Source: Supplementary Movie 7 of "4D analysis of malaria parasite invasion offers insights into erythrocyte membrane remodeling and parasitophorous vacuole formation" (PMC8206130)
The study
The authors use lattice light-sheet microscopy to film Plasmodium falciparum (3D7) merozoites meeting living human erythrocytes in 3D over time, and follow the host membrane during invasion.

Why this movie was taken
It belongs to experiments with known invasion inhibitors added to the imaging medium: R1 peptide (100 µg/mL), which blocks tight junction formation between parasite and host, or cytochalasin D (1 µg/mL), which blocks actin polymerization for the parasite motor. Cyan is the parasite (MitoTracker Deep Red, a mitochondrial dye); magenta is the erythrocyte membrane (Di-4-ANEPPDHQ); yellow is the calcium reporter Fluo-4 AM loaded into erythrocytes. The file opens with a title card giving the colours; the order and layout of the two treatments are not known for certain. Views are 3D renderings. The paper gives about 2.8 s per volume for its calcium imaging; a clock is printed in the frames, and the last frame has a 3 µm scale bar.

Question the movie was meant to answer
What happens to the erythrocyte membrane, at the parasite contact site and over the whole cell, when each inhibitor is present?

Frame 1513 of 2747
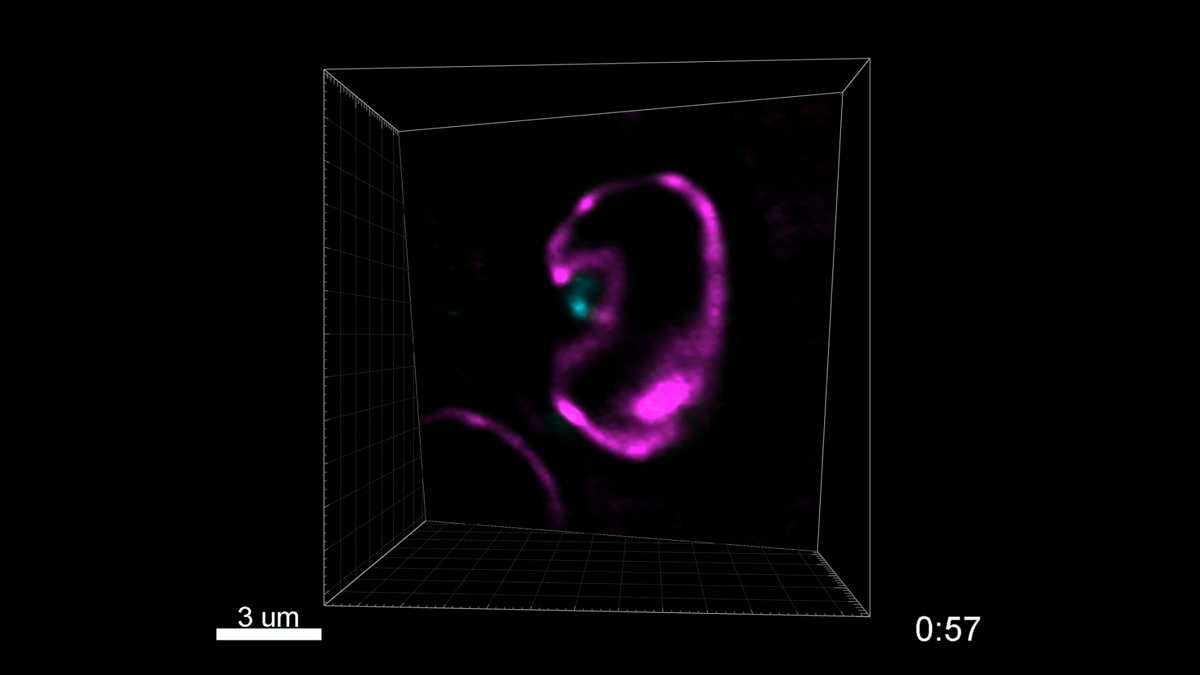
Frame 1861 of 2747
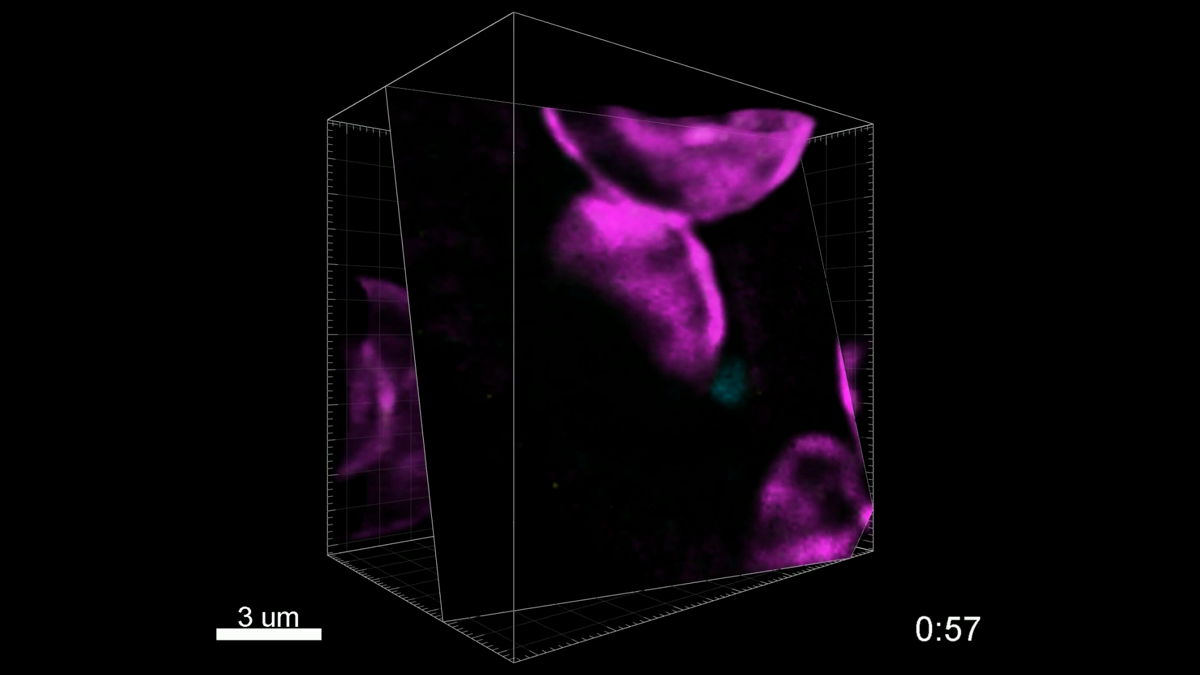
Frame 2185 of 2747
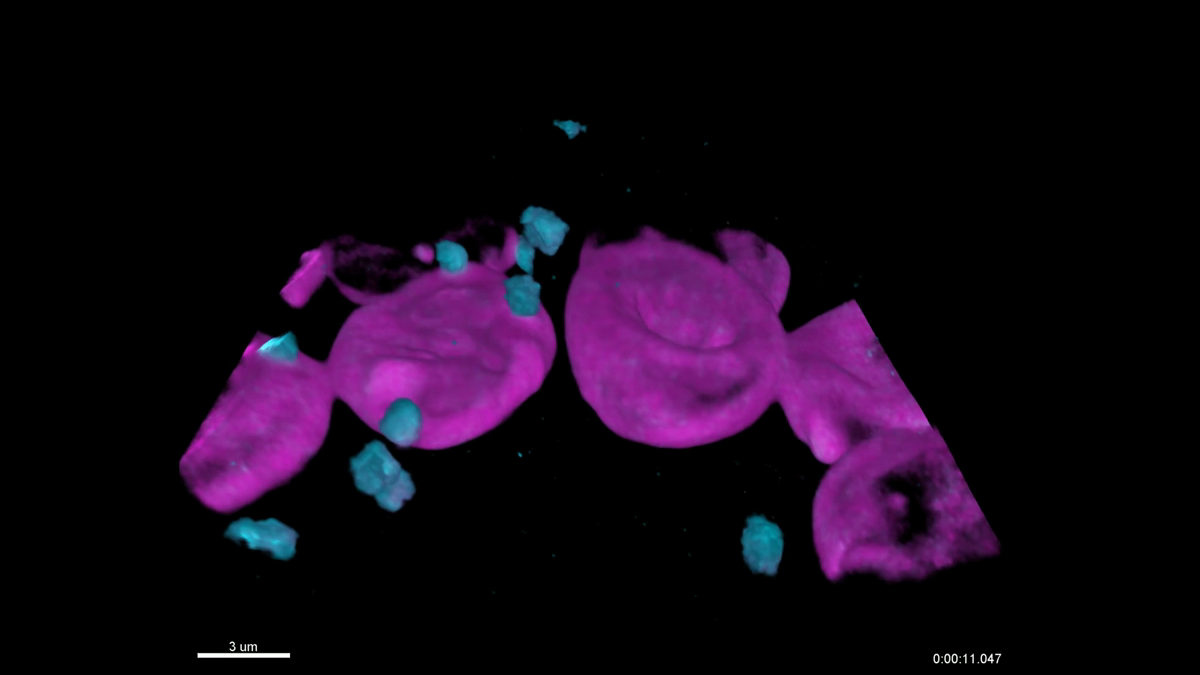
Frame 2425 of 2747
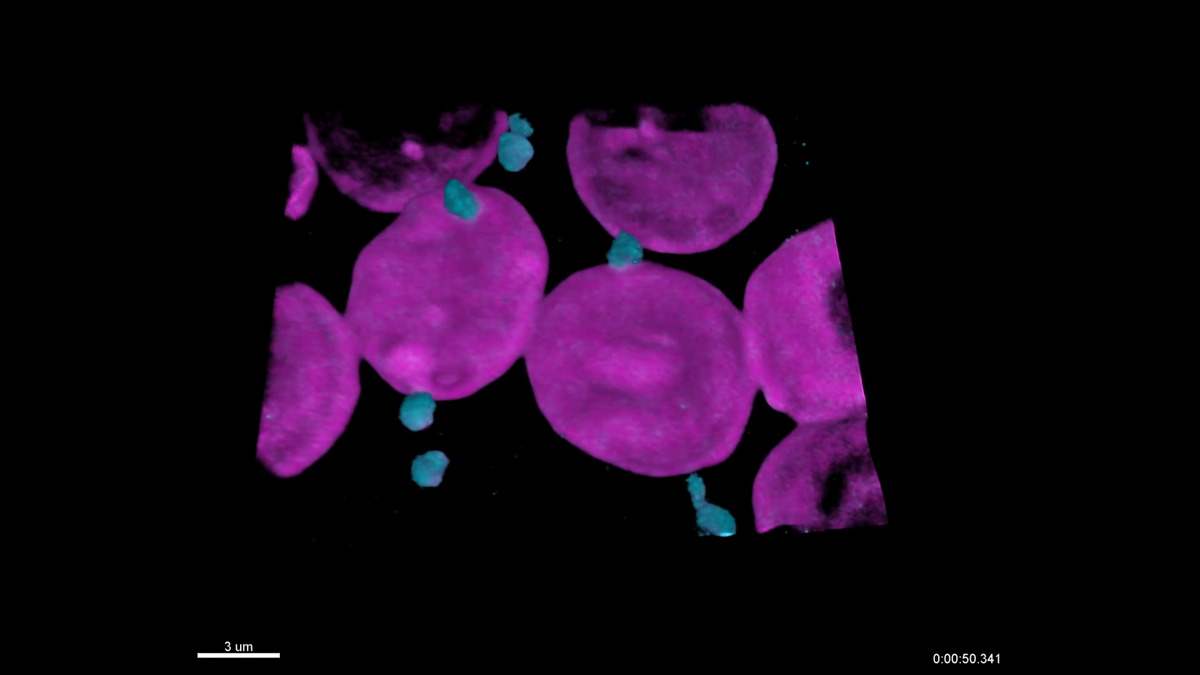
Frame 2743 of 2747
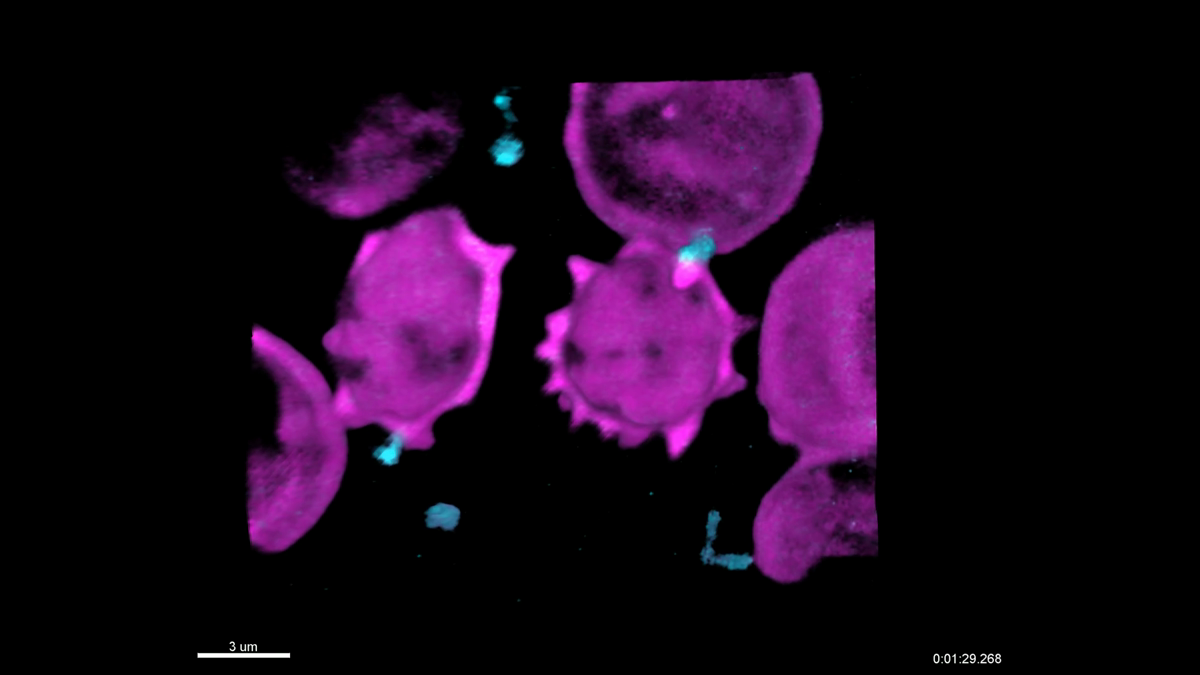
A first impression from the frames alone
Host membrane finger points into the erythrocyte under cytochalasin D, whereas R1 protrusions run outward past the parasite. Frames: once the view cuts into the cell, a strongly Di-4-ANEPPDHQ-labelled finger about 1 µm long runs inward from below an external merozoite and persists to the end. In R1 the peg (frames 941-1332) and tether (433-706) run outward. Established: R1 blocks AMA1-RON2 engagement, whereas cytochalasin D blocks the motor downstream of it. Inference: a formed junction may direct drawn or secreted membrane inward even without a motor, giving an empty vacuole precursor; without a junction the membrane spills outward. It rests on one clear inward case.

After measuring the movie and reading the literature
Inward membrane finger beneath a stalled malaria parasite
In one red cell treated with cytochalasin D, a bright stub of membrane about one micrometre long points inward from a stuck malaria parasite, whereas strands in two R1-treated cells point outward; the authors already report this contrast.

A merozoite enters a red cell by gripping it at a tight junction and driving itself in with an actin motor. The first reader saw a membrane finger pointing into the cell when cytochalasin D blocked the motor, and strands pointing outward when R1 peptide blocked the grip.

What could not be tested comes first. The volumes are not available, so there were no unclipped sections or blind counts, and no junction or rhoptry marker was found under cytochalasin D. The cause is therefore untested.

The finger is there, at 1 of 3 contacts followed under cytochalasin D; the other two are unresolved. In the central cell a stub lies beneath the merozoite once the view is cut open, from frame 2586 to the end. It measures 1.25 by 0.55 µm at frame 2626 and 0.92 by 0.71 µm at 2746, with red 246-248 against 153-167 for the cell body. Before 2621 the same measurement finds nothing there. The display is near saturation and the view moves with time, so onset and growth cannot be read. The outward strands appear in 2 of 2 featured R1 cells.

The contrast is less clean than claimed. The R1 cell with the outward peg is later pushed inward around its merozoite, and the other R1 cell has bright knobs of unresolved direction. The inward push wraps a parasite and is not an empty finger, but it shows that direction depends on stage. Movie 5 adds no resolved cytochalasin D finger, and the cytochalasin D sections in Supplementary Fig. 3c show no obvious one.

The source paper states the finding outright. Its Results say cytochalasin D structures projected into the interior while R1 tethers lay outside, and its Discussion repeats it. Fig. 4c-d shows orthogonal views, two examples per drug, with the inward form in two independent experiments. Panel d-ii may be this same contact inverted, which is inference.

The paper also proposes that material released after junction formation stays confined to the vacuole membrane. RON3 supports surface release under R1 (Movie 8; Supplementary Fig. 5c), as do RhopH2 and RhopH3 elsewhere, although Clag3.1 still enters the cytoplasm. A rival is that the active motor, which R1 leaves working, pulls membrane outward; cytochalasin D parasites barely deform cells.

Verdict: a real observation in one cell here, already printed by the authors, with most of the explanation theirs. Only a marker experiment under cytochalasin D would be new.

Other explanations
Outward spike seen in projection: about 5%. For: crenated cell, clipped view. Against: it lies inside the cut wall, in line with the merozoite, and Fig. 4d sections show inward stubs. | Thickened membrane made finger-like by saturation, clipping or blend rendering: about 15%. For: it brightens as the view moves, is rounder at the end, and the legend itself says 'membrane thickening'. Against: about 2:1 elongation at 2626-2666. | Direction set by motor activity rather than the junction: about 40% as alternative cause. For: R1 parasites still deform the cell strongly and one pushes the membrane inward, while cytochalasin D parasites barely deform it. Against: RON3 spread on the surface under R1. | Pre-existing inclusion: under 5%; the interior was hidden before the cut, so it cannot be fully excluded.

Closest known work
PMC8206130 (opened): nearest; same drugs, movie and contrast of direction. Not given: a count of direction, or a marker under cytochalasin D. Nothing in the observation is left as new. | PMC4344246 (opened, passages): same R1 and cytochalasin D doses; 88.4% of cytochalasin D merozoites deform the cell weakly or not at all; cites R1 rhoptry material spread outside the cell. No fingers in the passages read. | PMC8989874 (opened, passages): under R1, RhopH2 and RhopH3 on the surface, but Clag3.1 still enters the cytoplasm, so R1 does not send all material outward. | Toxoplasma empty vacuoles and Miller 1979: leads only, not opened.

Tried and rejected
Timing growth of the finger: rejected, cut and view change with the clock. Brightness as membrane amount: rejected, near saturation. Counting the left cell's two contacts as inward: direction unresolved. A second case in Movie 5: bright patches only. A clean outward-only R1 rule: not kept, since R1 example 2 also indents inward and the upper R1 cell has unresolved knobs.

